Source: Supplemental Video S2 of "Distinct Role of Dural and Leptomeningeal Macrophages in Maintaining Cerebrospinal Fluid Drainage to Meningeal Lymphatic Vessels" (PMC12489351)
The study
The authors deplete macrophages in the meninges of adult mice and test what this does to meningeal lymphatic vessels and to CSF drainage. One method is injection of clodronate liposomes, which are toxic to phagocytes that engulf them, into the CSF at the cisterna magna (25 µL); controls get PBS liposomes.

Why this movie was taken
It follows a CSF tracer in a live, anaesthetised mouse (C57BL/6 male, 8-12 weeks old, probably wild type) 7 days after clodronate liposomes; a companion movie shows a PBS-liposome control. The XML caption assigns this file to the clodronate mouse; the frames carry no label to confirm it. The scalp is removed and the intact skull is viewed by fluorescence stereomicroscopy. The grey signal is FITC-dextran (2 MDa), injected into the cisterna magna in a 5 µL tracer mix at 1 µL/min. Single panel. The paper states 60 min of imaging; frame interval, exact time span and scale are not given in the frames.

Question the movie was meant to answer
Where, when and how much does the CSF tracer signal appear through the skull in a mouse treated with clodronate liposomes?

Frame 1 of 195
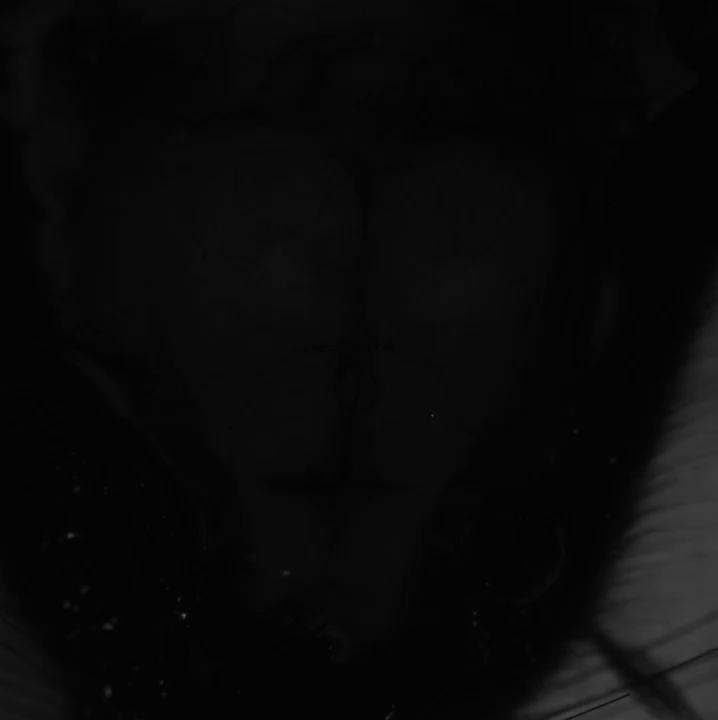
The system is the CSF space over the brain of a living mouse, seen through intact skull. The choroid plexus secretes CSF, which leaves the fourth ventricle into the cisterna magna and spreads through the subarachnoid space and along pial arteries, helped by arterial pulsation. Other work shows it leaving along olfactory nerves through the cribriform plate, along other cranial nerves, and through meningeal lymphatics. Macrophages line pial vessels, the leptomeninges and the dura, where they engulf material and may influence vessels and matrix. Clodronate should have removed many of them a week ago, though nothing here shows how completely. The 2 MDa FITC-dextran is too large to enter brain tissue readily, so its signal should mainly trace fluid paths at the surface and around vessels.

The surface CSF carries no detectable tracer yet. The two cerebral hemispheres give only a faint, even glow, probably autofluorescence and scattered light, and no pial artery is outlined. The dark midline fits blood in the superior sagittal sinus absorbing light; crossing dark lines probably mark large veins or sutures. By shape, the narrow end holds the olfactory bulbs, so the cisterna magna lies beyond the wide end. Tracer may not have been infused yet, or may still be deep.

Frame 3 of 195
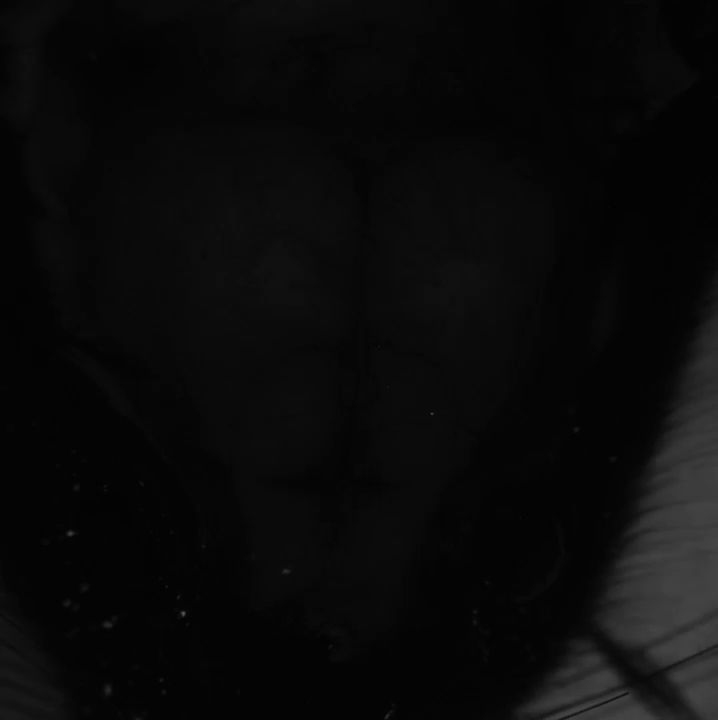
The CSF over the dorsal brain still carries no detectable tracer. Both hemispheres and the olfactory bulbs keep their faint, even glow, no pial artery lights up, and the dark midline over the sagittal sinus is unchanged. The whole head is slightly brighter than in the first image, cerebellar region and cortex alike, so illumination or detection explains this better than arriving FITC-dextran. The two slightly paler patches over the hemispheres were already present.

This says little about macrophage loss. The picture renews only every third frame, so this is the second image; if the stated 60 minutes are evenly spread, at most about a minute has passed, while a 5 µL infusion at 1 µL/min takes five. Any dextran already delivered is probably still in the cisterna magna or the basal cisterns, too deep to see through bone. The frames therefore serve as a baseline for judging later arrival.

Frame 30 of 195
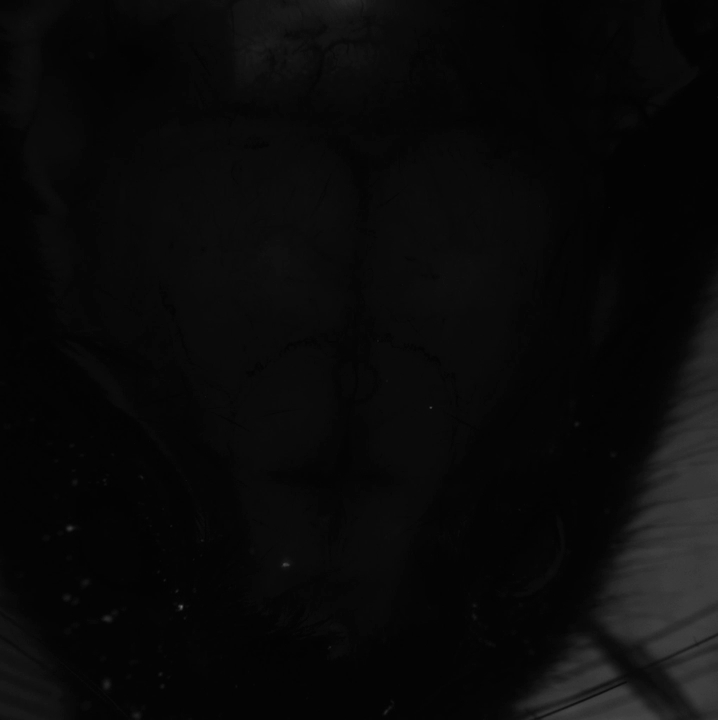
FITC-dextran is probably now reaching CSF spaces at the back of the brain, nearest the cisterna magna. Behind the dark transverse band at the rear of the hemispheres, likely the transverse sinuses, a glow over the cerebellar region begins by about frames 9-12, climbs steeply until about frame 21, then rises only slowly to about twice its starting level. Branching vessels stand out dark against it, as expected if blood absorbs light from tracer lying beneath them. The steep phase lasts roughly five minutes with even spacing, so the bend may mark the end of a five-minute infusion. Scatter from the injection site, or leakage there, could add to the glow.

The dorsal cortex and olfactory bulbs show no tracer, and no pial artery brightens. The sharper dark lines over the hemispheres look like clearer sutures or veins, not a change in flow.

At about nine minutes, entry is caudal and weak. In the companion PBS-liposome mouse the cerebellar glow begins by frame 3 and is far stronger by now, and tracer already shows at the olfactory midline. The entry here is therefore later than in that one control, but tissue covering part of this cerebellum, injection quality and camera settings could contribute besides macrophage loss.

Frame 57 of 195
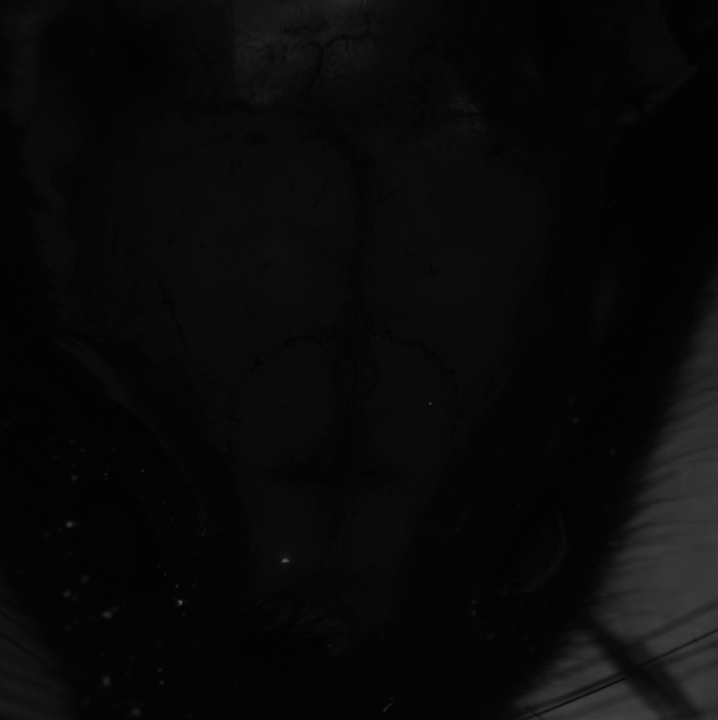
FITC-dextran is probably continuing to fill CSF spaces over the cerebellum and is now also collecting along the transverse sinuses. The cerebellar glow strengthens only slowly, but the branching vessels stand out more sharply against it, as expected if tracer is accumulating beneath or around light-absorbing blood. From about frame 36, near 11 minutes, a mottled patch appears beside one transverse sinus and more than doubles by frame 57. On the other side, a spot at the sinus edge of the cerebellum becomes distinct by about frames 42-48, so the two sides begin only a few minutes apart. These could be CSF in the cleft between cerebellum and cortex, or tracer in dura around the sinus, where other work finds patchy deposits and lymphatic vessels [PMC9253621]; shape cannot distinguish these. The glow's straight edge probably marks overlying tissue, so the asymmetry need not reflect one-sided flow.

The dorsal cortex and olfactory bulbs remain at baseline, with no pial artery outlined, apart from the first faint rise along the back edge of one hemisphere. At about 17 minutes, visible tracer is still caudal, whereas the companion PBS mouse already shows lateral and olfactory signal. Weak delivery or deep routes could explain the lag as well as macrophage loss.

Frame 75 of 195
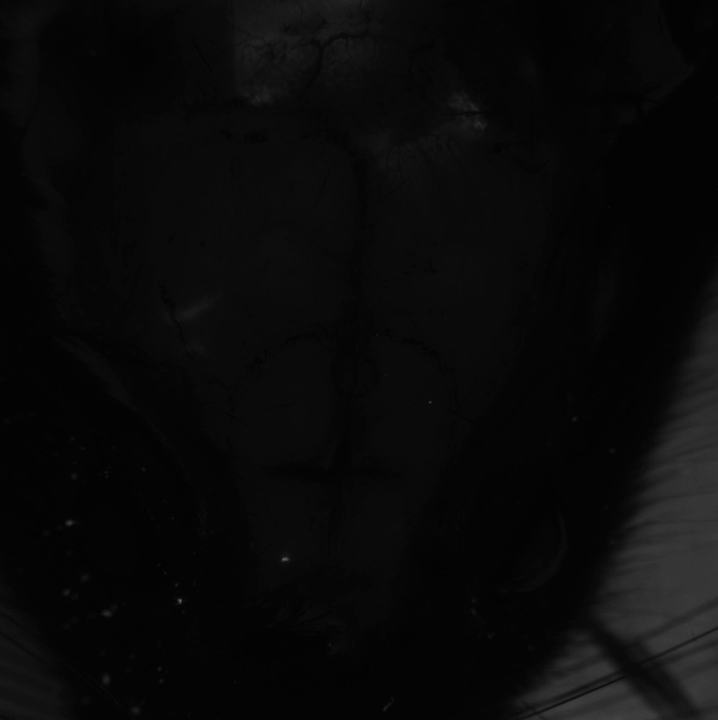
FITC-dextran has probably now reached the lateral cortex by a deep route, from the basal cisterns up along branches of the middle cerebral artery. A faint streak appears at about frame 69 on the side of one hemisphere and strengthens by frame 75, joined by a weaker one just rostral to it. Their position and slant fit these branches, and no visible surface track links them to the cerebellar glow. In other work, tracer imaged through the skull appears along this artery and spreads slowly in the spaces around its branches [PMC6338719]; here the artery itself is not resolved, so spread in nearby subarachnoid space or dura remains possible.

Caudally, tracer keeps accumulating. The patch beside the transverse sinus brightens and extends toward the midline along the back of the hemisphere, crossed by fine dark vessels, and the spot near the sinus on the other side strengthens too. Near the midline this glow may come from CSF in the quadrigeminal cistern, which lies below the gap between cortex and cerebellum.

The opposite lateral cortex, dorsal midline and olfactory bulbs stay at baseline. With even spacing, lateral arrival is near 21 minutes, against about 11 minutes in the companion PBS mouse; two animals cannot tie that delay to macrophage loss.

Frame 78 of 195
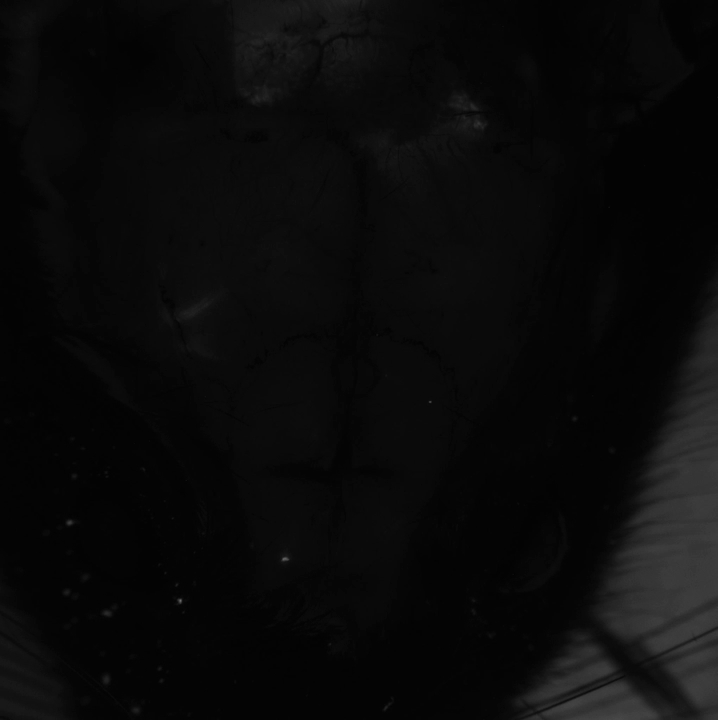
FITC-dextran continues to collect along the lateral cortex of the same hemisphere, and its pattern now looks a little more like tracer following a branching vessel. The first streak is slightly brighter and better defined toward the midline. The weaker rostral one is now a distinct thin line, and the two spread apart from nearly the same place at the lateral edge. That fits neighbouring branches of the middle cerebral artery coming into view from below, where muscle or bone hides their common stem. The sutures also look crisper, so part of this definition may be focus. No arterial wall is resolved, so perivascular and nearby subarachnoid tracer remain indistinguishable.

Caudally, the patch beside the transverse sinus brightens slightly, consistent with continued filling. The opposite lateral cortex, dorsal midline and olfactory bulbs remain at baseline. With even spacing, only about a minute has passed, too short to judge a rate or any effect of macrophage loss.

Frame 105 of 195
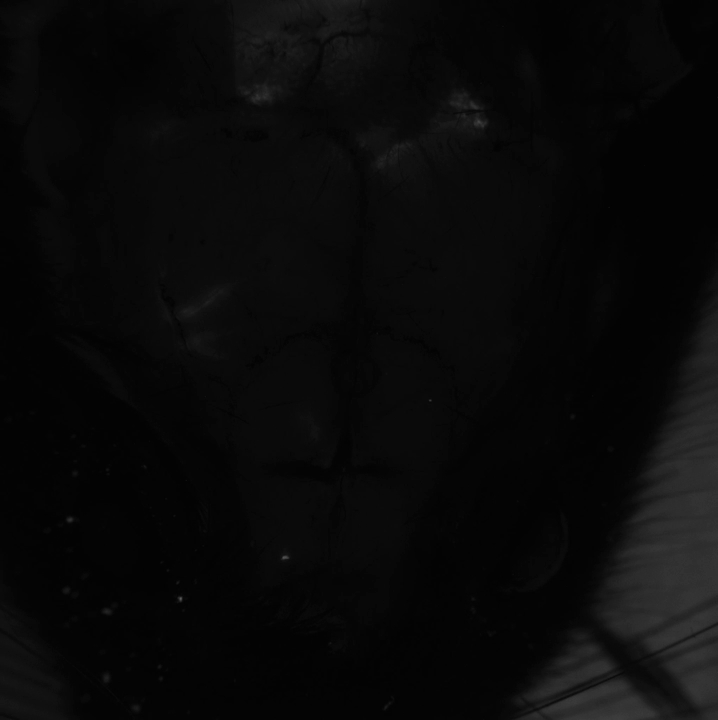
FITC-dextran is probably still being redistributed through CSF spaces, and it now appears at rostral sites. By about frame 84, near 26 minutes, a faint streak emerges in the frontal cortex beside the midline, just behind the dark band bordering the olfactory bulbs, and it broadens. By about frames 97-105 a tiny point of signal also appears where that band meets the midline. No surface track joins these to the lateral streaks, so tracer may have come up from the basal cisterns along anterior cerebral artery branches or through the cistern between frontal cortex and olfactory bulbs. In the companion PBS mouse, the olfactory midline filled strongly from about frame 21.

In the lateral cortex, the base of the main streak reaches an early peak near frame 84, then dims slightly while signal reaches farther toward the midline; the rostral streak broadens. This fits distal spread along middle cerebral artery branches, although focus could explain so small a dip.

Caudally, the glow along the back of the hemisphere brightens toward the midline, a weaker one begins just across the midline, and a faint patch appears at the caudolateral edge of the other hemisphere. The opposite lateral cortex and most of the olfactory bulbs remain near baseline at about 32 minutes.

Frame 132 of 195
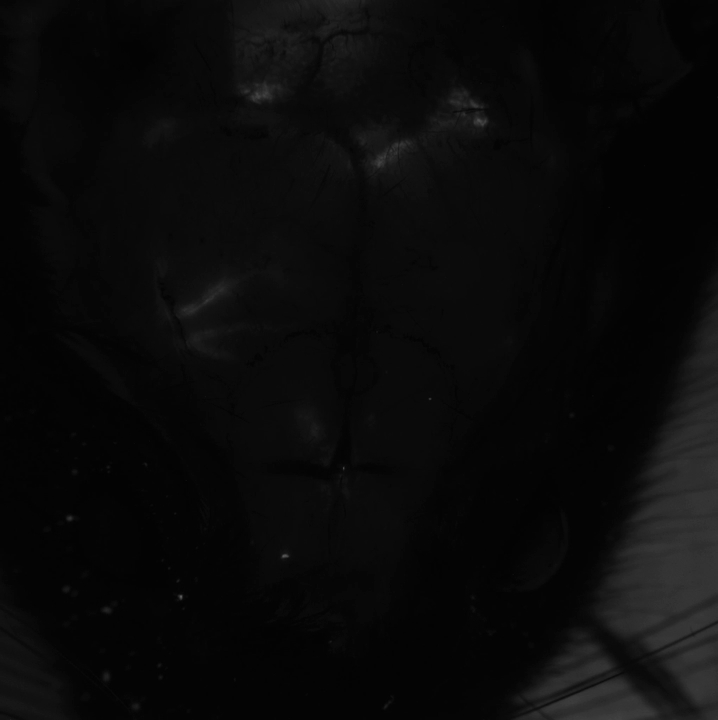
FITC-dextran is still being redistributed, probably along branching pial arteries. If frames are evenly spaced this is about 40 minutes, long after a five-minute infusion should have ended, so CSF mixing and arterial pulsation are likelier drivers than injection pressure. In the lateral cortex, the main streak brightens again and sends a faint extension toward the midline, while the rostral one resolves into two diverging limbs. This strengthens the reading of middle cerebral artery branches filling distally, although no arterial wall is resolved. A faint spot also appears at the lateral edge of the opposite cortex by about frames 123-132, so the same route is probably opening there.

The frontal patch broadens, and a much weaker counterpart appears across the midline. The midline point at the olfactory border grows steadily and gains fine lines on the olfactory side, unlike a fixed surface glint. Tracer may lie around the rostral venous confluence, where other work finds tracer next to dural lymphatics [PMC9253621], or in the cistern beneath it [PMC7706057].

Caudally, signal near the midline strengthens on both sides, while the patch beside one transverse sinus and the cerebellar glow change less, consistent with tracer moving onward. Most of the opposite cortex remains at baseline. Net brightening does not measure drainage.

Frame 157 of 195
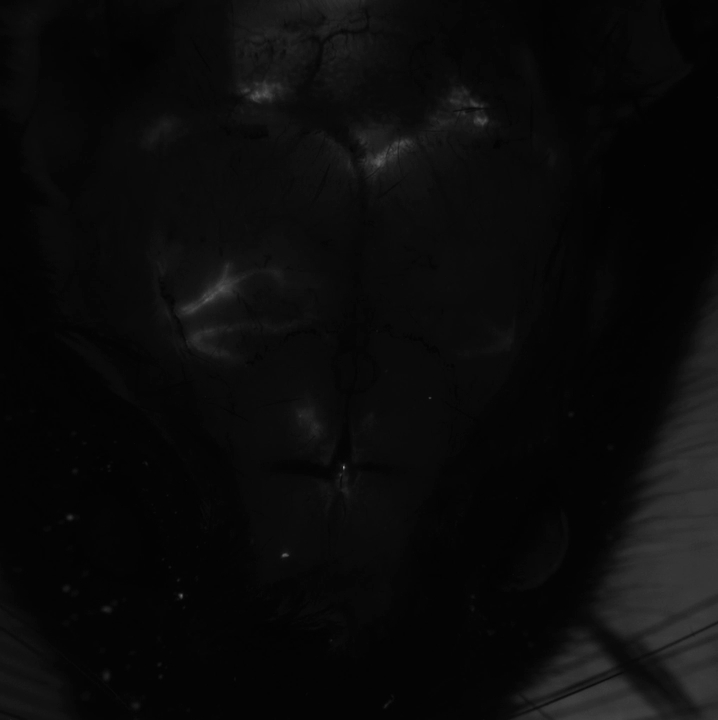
FITC-dextran is probably advancing into finer branches of the perivascular network over the lateral cortex. By about frame 145 the main streak clearly forks into a short caudal spur and a longer limb that curves toward the midline, and both strengthen. The rostral pair also reaches farther medially. Filling from the lateral base outward into a tree strongly supports middle cerebral artery branches over diffuse subarachnoid spread, though tracer in CSF just beside the arteries remains possible.

In the opposite lateral cortex, the faint spot extends by about frame 138 into a line running toward the midline, and a second limb diverges from the same base by about frame 147, roughly mirroring the rostral pair. The same route therefore probably serves both hemispheres, with delayed or weaker delivery on this side.

At the olfactory border, the midline point grows into a brighter, elongated cluster, consistent with tracer around the rostral venous confluence or in CSF beneath it; this need not be outflow. Caudally the regions now differ: the patch beside one transverse sinus has nearly plateaued, but the glow near the midline and the spot by the opposite sinus still rise by about a quarter. At about 48 minutes, tracer is still arriving over the cortex.

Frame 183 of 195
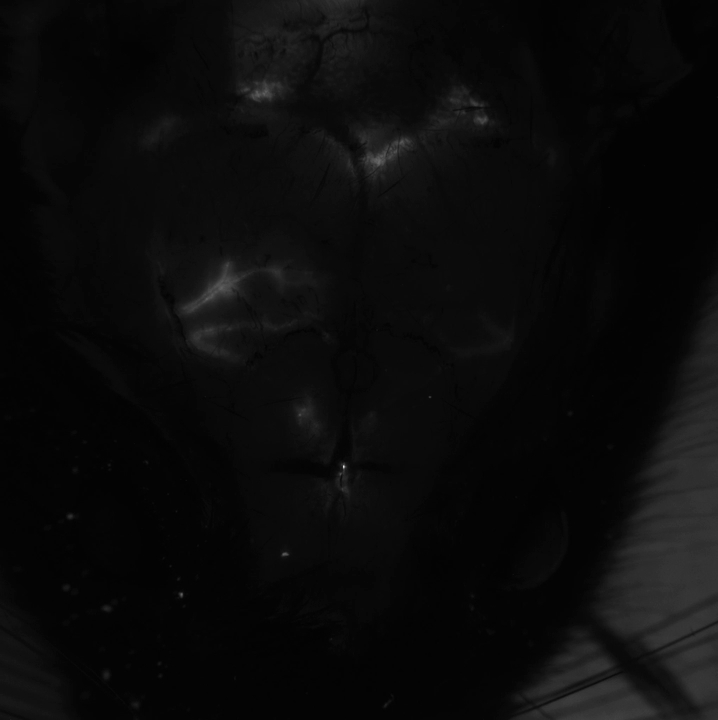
FITC-dextran is still creeping outward along the branches of what are probably middle cerebral arteries, with no sign yet of washing out. In the more strongly filled hemisphere, the long limb of the main tree brightens toward its tip, which now forks faintly toward the midline, and the rostral branch extends medially to the suture. The stem itself has almost stopped brightening while the tips gain tracer, so transport along the branches continues. Fine dark vessels crossing between these branches carry no tracer alongside, which fits periarterial travel, although some may lie in dura or bone.

On the opposite side, both limbs strengthen, and a new thin line begins to show between this tree and the weaker frontal patch beside the midline. It could be a connecting arterial branch filling from either end. The frontal patch sharpens around a bright point, and the midline cluster at the olfactory border brightens by nearly half relative to unfilled cortex.

The patch beside one transverse sinus has plateaued, from balanced inflow and loss or from trapped tracer, while the caudal glow near the midline still rises slowly. At about 56 minutes, cortical arrival still outpaces visible clearance. In the companion PBS mouse, lateral cortical signal is already falling by this stage; a late, prolonged arrival here could hide any equal loss.

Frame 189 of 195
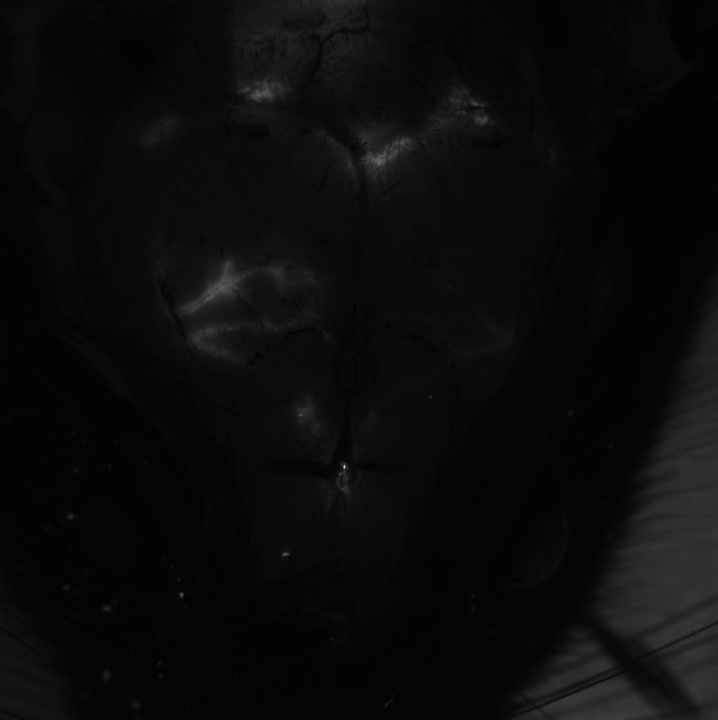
FITC-dextran is still creeping into distal branches over these roughly two minutes (near 58 minutes, if frames are evenly spaced), although the overall pattern holds. The main lateral stem and the caudal patches look slightly dimmer, but unfilled cortex and the surroundings beside the head dim too, so lower illumination or detection is likelier than the start of clearance. Measured against unfilled cortex, the stem is unchanged while the forked tip of the long limb gains nearly a tenth and the midline cluster at the olfactory border gains about six percent. The thin line toward the frontal patch of the opposite hemisphere also becomes slightly clearer.

A steady stem with filling tips suggests that tracer passes through the proximal branch about as fast as it is supplied, or that this very large tracer lingers there while some moves on. With macrophages presumably depleted, reduced uptake by perivascular cells could favour lingering, but this movie cannot separate that from slow fluid exchange.

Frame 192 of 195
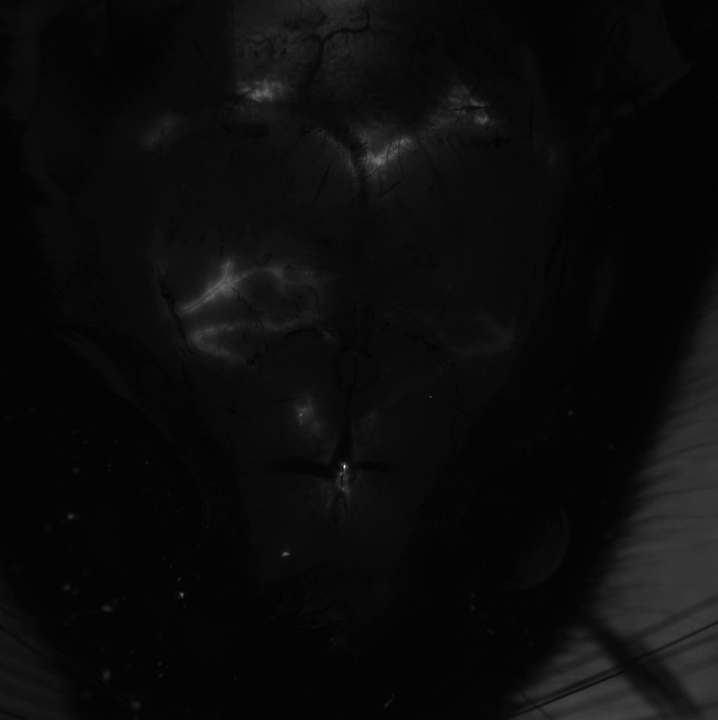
FITC-dextran continues to reach the distal branches over this interval, roughly a minute and close to the stated 60-minute end. The whole head brightens by several percent, including unfilled cortex, which reverses the earlier dimming and confirms that it was not clearance. Beyond this shared change, the forked tip of the long limb and the midline cluster at the olfactory border each gain about five to six percent, while the main lateral stem does not change.

The signal therefore still moves outward without a visible loss at its source. The patch beside one transverse sinus stays at its plateau, so tracer there is either being replaced about as fast as it leaves or staying where it settled. No new route appears. None of this identifies an effect of macrophage loss by itself.

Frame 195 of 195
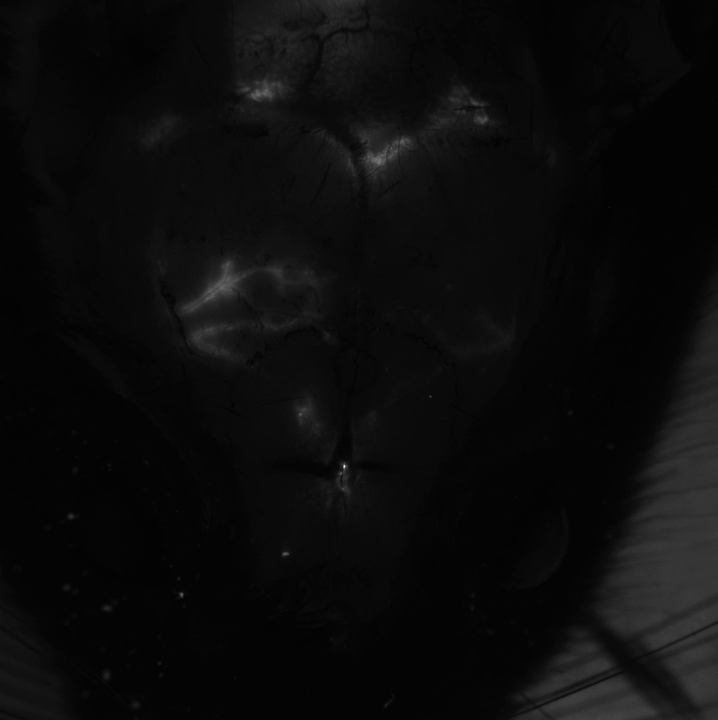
FITC-dextran is still gaining in the distal branches as the movie ends. Relative to unfilled cortex, the forked tip of the long limb rises by about another five percent in this last minute, the olfactory midline cluster by about two percent, and the stem holds. No region shows clear washout, so filling is incomplete at the stated hour.

Over that hour, tracer appeared first over the cerebellum, then beside the transverse sinuses, then along probable middle cerebral artery branches, earlier and more strongly on one side, with frontal and olfactory midline signal from the middle of the movie. This mouse therefore still moves CSF tracer to the dorsal surface a week after clodronate. Compared with the companion PBS-liposome mouse, arrival is later at every dorsal site and much weaker overall, most strikingly at the olfactory midline; that mouse had also lost part of its lateral cortical and central cerebellar signal by the end. The contrast fits impaired CSF transport after macrophage loss, but one mouse per group, differing exposure of the cerebellum and unknown injection quality leave the cause open, and neither movie measures outflow.

